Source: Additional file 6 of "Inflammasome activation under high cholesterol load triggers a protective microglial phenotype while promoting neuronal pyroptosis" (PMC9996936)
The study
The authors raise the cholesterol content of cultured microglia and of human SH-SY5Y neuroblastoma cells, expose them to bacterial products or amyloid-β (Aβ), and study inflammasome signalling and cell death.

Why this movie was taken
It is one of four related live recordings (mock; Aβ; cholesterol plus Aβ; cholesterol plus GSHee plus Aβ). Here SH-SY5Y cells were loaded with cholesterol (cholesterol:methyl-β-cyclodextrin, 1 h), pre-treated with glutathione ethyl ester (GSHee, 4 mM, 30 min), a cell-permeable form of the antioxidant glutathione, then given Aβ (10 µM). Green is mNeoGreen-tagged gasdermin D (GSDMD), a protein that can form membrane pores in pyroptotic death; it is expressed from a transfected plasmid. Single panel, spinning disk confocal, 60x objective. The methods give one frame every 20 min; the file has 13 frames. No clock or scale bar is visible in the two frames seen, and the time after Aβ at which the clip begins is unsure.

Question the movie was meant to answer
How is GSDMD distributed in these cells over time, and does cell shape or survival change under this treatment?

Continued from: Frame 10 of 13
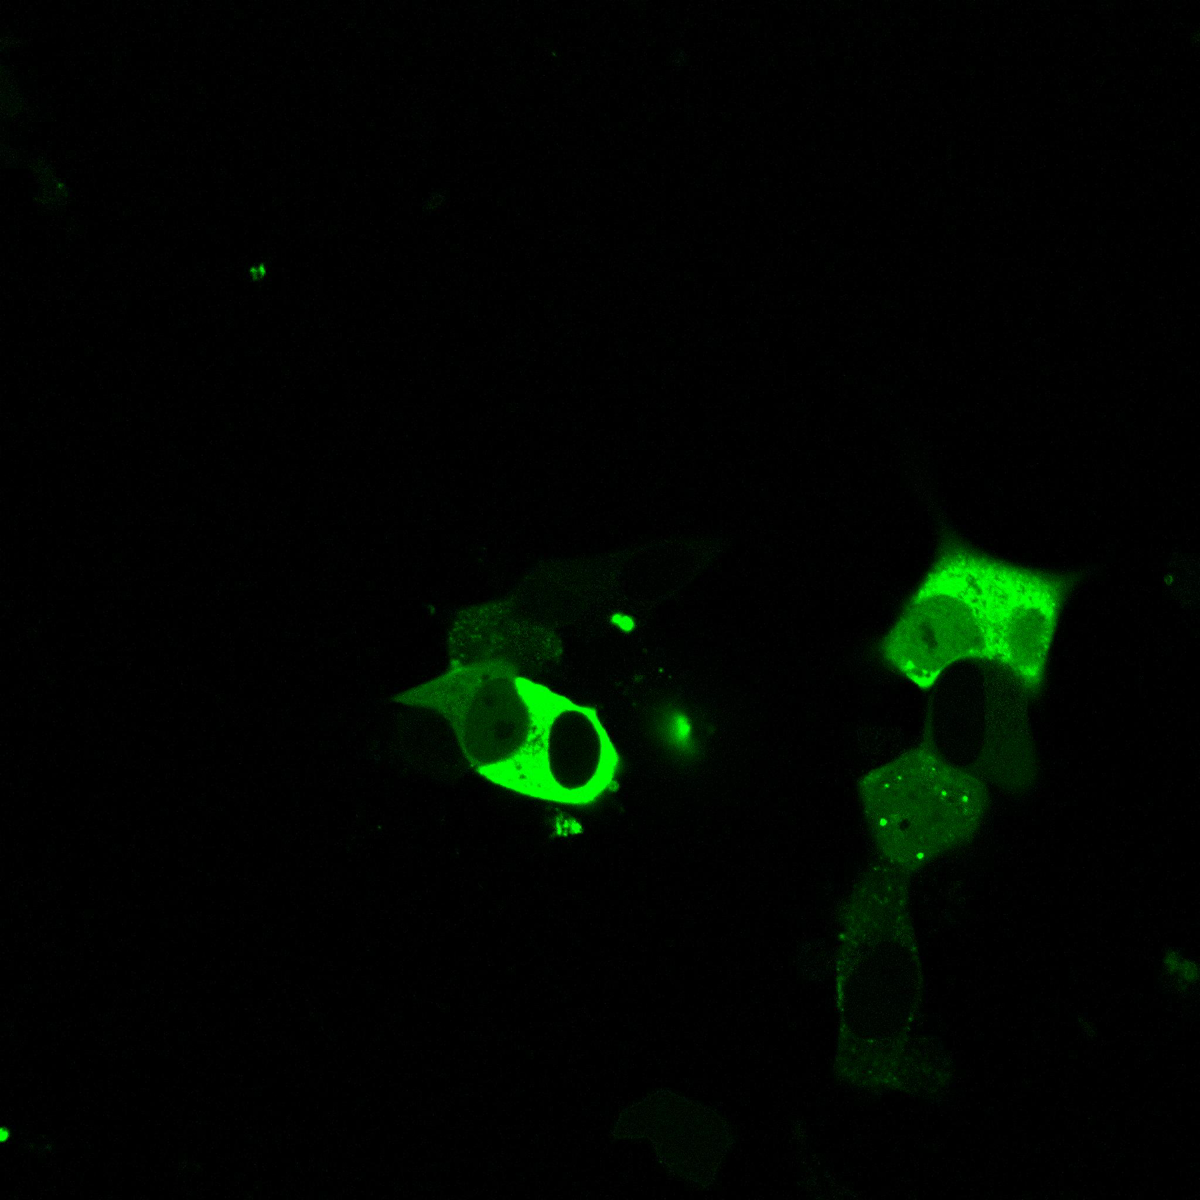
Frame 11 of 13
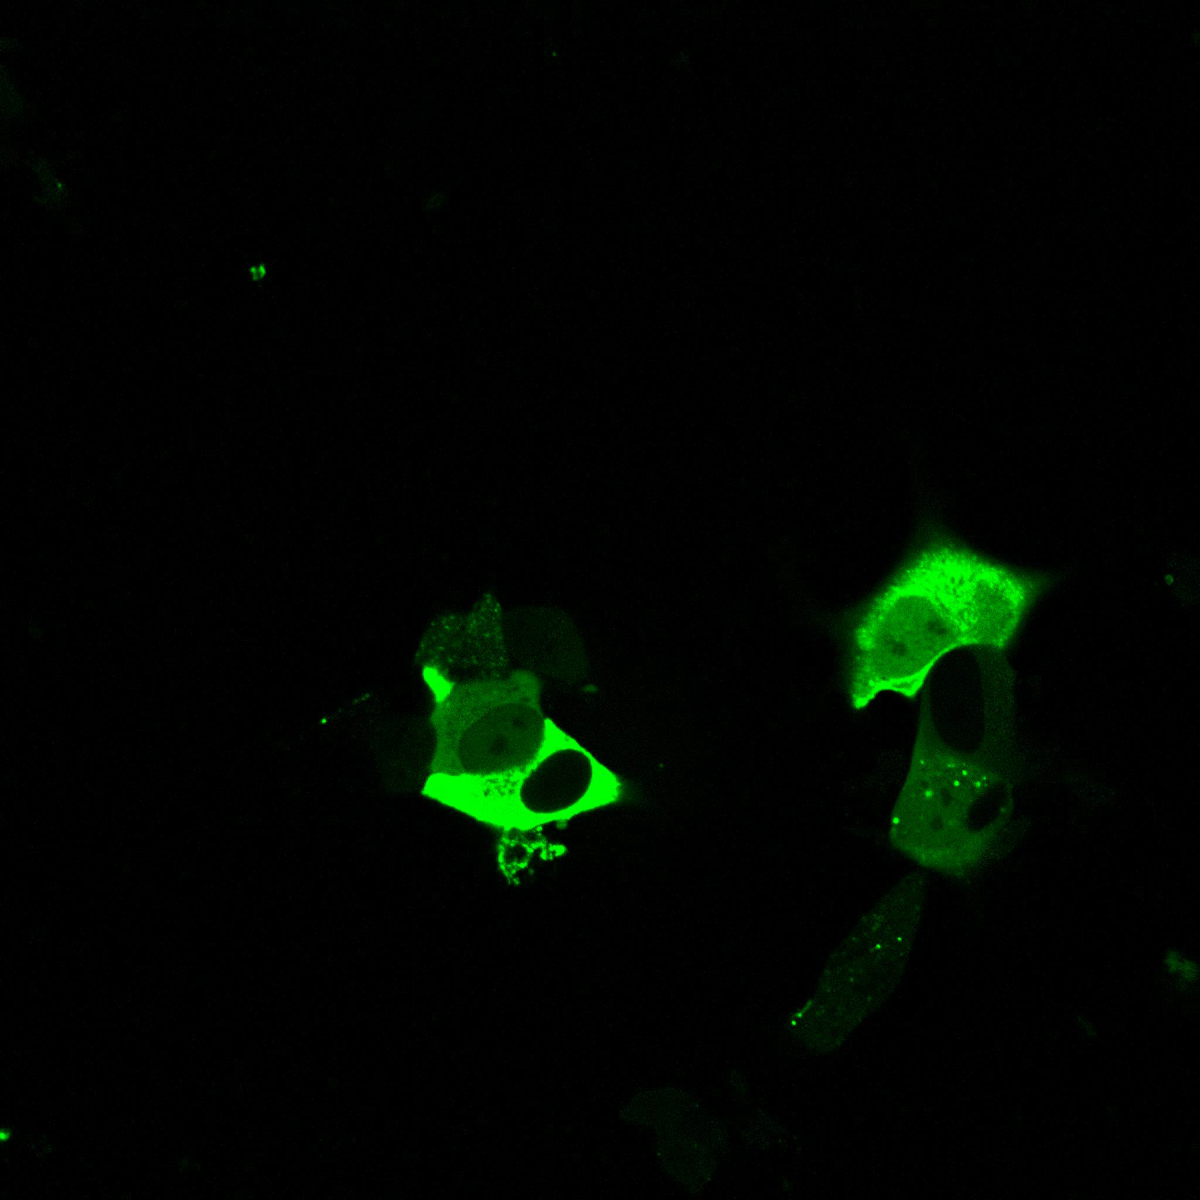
The neuroblastoma cells remain mechanically active and keep their GSDMD, with no lysis visible in the tracked cells. In the cluster, the strong expresser has pulled out into points at both ends, with its dark nucleus tilted, as traction on new adhesions would do. An equally bright wedge at the far corner of its moderate neighbour is probably this cell's process passing out of plane, or a captured fragment.

The granular patch below has opened into a lacy, beaded network. Membrane-bound debris or a fragmenting process could look like this, though no source cell is seen bursting. The two bright bodies nearby have gone, which suggests loosely attached debris rather than settled cells.

In the right-hand group, the focus-bearing cell keeps its round foci and now abuts the dim neighbour so closely that their border is lost. A new dark oval at its side could be a vacuole or an overlapped nucleus. The separate cell below became a dimmer spindle without its nuclear shadow, through reshaping or a focus shift, and it now carries several bright foci and a short streak near its far tip, about twice as bright as its puncta 20 minutes before. Bright foci are thus no longer unique to one cell.

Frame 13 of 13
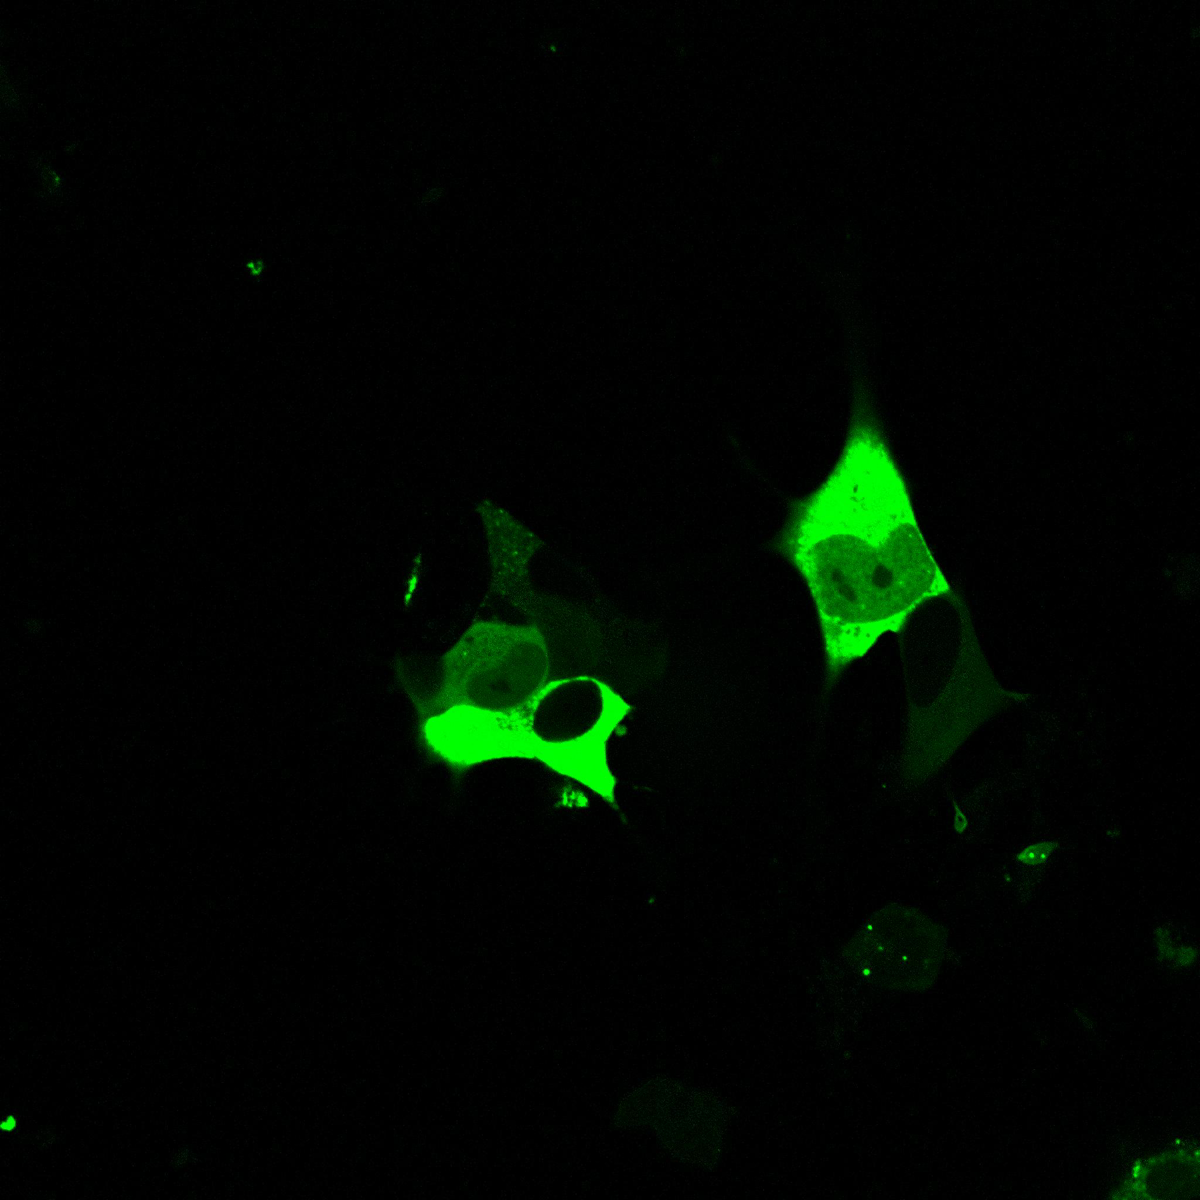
One GSDMD-expressing cell has probably been lost. The focus-bearing cell, intact and spread at frame 11, was gone 20 minutes later, while its dim neighbour remained with its nucleus. Small GSDMD-positive fragments lie where its edge had been, and one now carries two round foci like those of the missing cell. Lysis, detachment or breakup could explain this. No ballooning or membrane rim was caught, but a rapid death could fall between frames, so pyroptosis is neither shown nor excluded, and my earlier reliance on its spreading as evidence of health was too strong. The separate cell below probably shortened into a compact body: its diffuse GSDMD matches the spindle it replaces and is about a quarter of the missing cell's, though a leaked, displaced focus-bearing cell is not excluded. That body showed one bright focus, then four, while its diffuse level barely changed.

Other cells stay active. The upper cell's nuclear areas now form one bilobed outline, favouring a single lobed nucleus recovering from its neighbour's passage, while its body lengthens into a long process and its GSDMD keeps rising. In the cluster, the strong expresser spreads and retains GSDMD, and the granular patch shrinks. Survival is therefore mixed; one field cannot show what GSHee did.

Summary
Intact GSDMD is normally held inactive in the cytosol. In other systems, inflammatory caspases release its N-terminal half, which forms plasma-membrane pores. In these cholesterol-loaded, GSHee-treated neuroblastoma cells, most GSDMD stayed diffuse for about four hours, assuming 20 min per frame. From 0 to 80 min, cells crawled, stretched and exchanged contacts. From 100 to 180 min, the dim top cell of the right-hand group slid across its brighter neighbour, its nucleus squeezed out of shape and then restored beyond it. One cell held bright GSDMD foci from the start; more came into view as it spread at 160 min. It was intact at 200 min and gone by 220 min, leaving small fragments. A compact, dim body below is probably the separate lower cell, since its diffuse GSDMD matches that cell rather than the missing one; a leaked, displaced cell is not excluded. Meanwhile the upper cell's GSDMD signal roughly doubled, and it and the central strong expresser kept spreading. Their traction indicates working cytoskeletons, although it does not prove full health.

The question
The movie answers partly. GSDMD is mainly diffuse, excluded from some nuclei and present in others, with puncta in several cells (frames 1, 5 and 9). No convincing, lasting plasma-membrane rim appears; bright bands around dark ovals are best read as cytoplasm around nuclei. Cell shape changes constantly, without recorded ballooning. Most followed expressers persist, but at least one probably left or died between frames 11 and 12. In the cluster, two strongly expressing profiles with nuclei became one by frame 7, so a second loss is possible.

The sister movies give a contrast. Mock and Aβ-alone cells are also spread and motile, with some bright debris. The few expressers in the cholesterol plus Aβ field are mostly rounded and nearly stationary from its first frame; one has GSDMD at its edge and loses its diffuse signal until three foci remain. The GSHee field looks much closer to mock, as protection would predict. In earlier work on cholesterol-loaded SH-SY5Y cells, restoring mitochondrial glutathione also countered Aβ-linked mitochondrial changes (PMC7941983). But each condition is one field with few cells, and the sister Aβ movies' titles give a 24 h exposure while the start time here is unsure. The interval could hide rapid lysis, and cleavage and viability are not reported.

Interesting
1. Bright GSDMD foci were present in the lost cell from the first frame, so they do not announce its loss. The dim body below, and a dying-looking cell in the cholesterol plus Aβ movie, also kept foci while diffuse GSDMD was low. Other work finds that pyroptotic corpses release soluble proteins but retain organelles (PMC10611922), so organelle-bound GSDMD could behave this way; aggregates are an alternative. Confidence is high for foci, low for leakage. Faster imaging with propidium iodide, organelle markers and a cleavage-resistant mutant would test this.

2. GSDMD entered some nuclei but not others, and the upper cell brightened in both cytoplasm and nucleus while a stationary dim body nearby stayed constant. Continued synthesis fits best, though shape and focus contribute; the nuclear difference could reflect altered transport, or cleaved or free tag. Confidence is high for the contrast, moderate for synthesis. Fractionation with immunoblotting, and imaging tag alone with a nuclear dye, would help.

3. The upper cell's nucleus, smooth with two nucleoli early on, was split into lobes while the neighbour passed, then returned as one bilobed outline. This favours a single deformed nucleus over two nuclei. Confidence is moderate. Membrane and DNA labels in z-stacks would distinguish these.

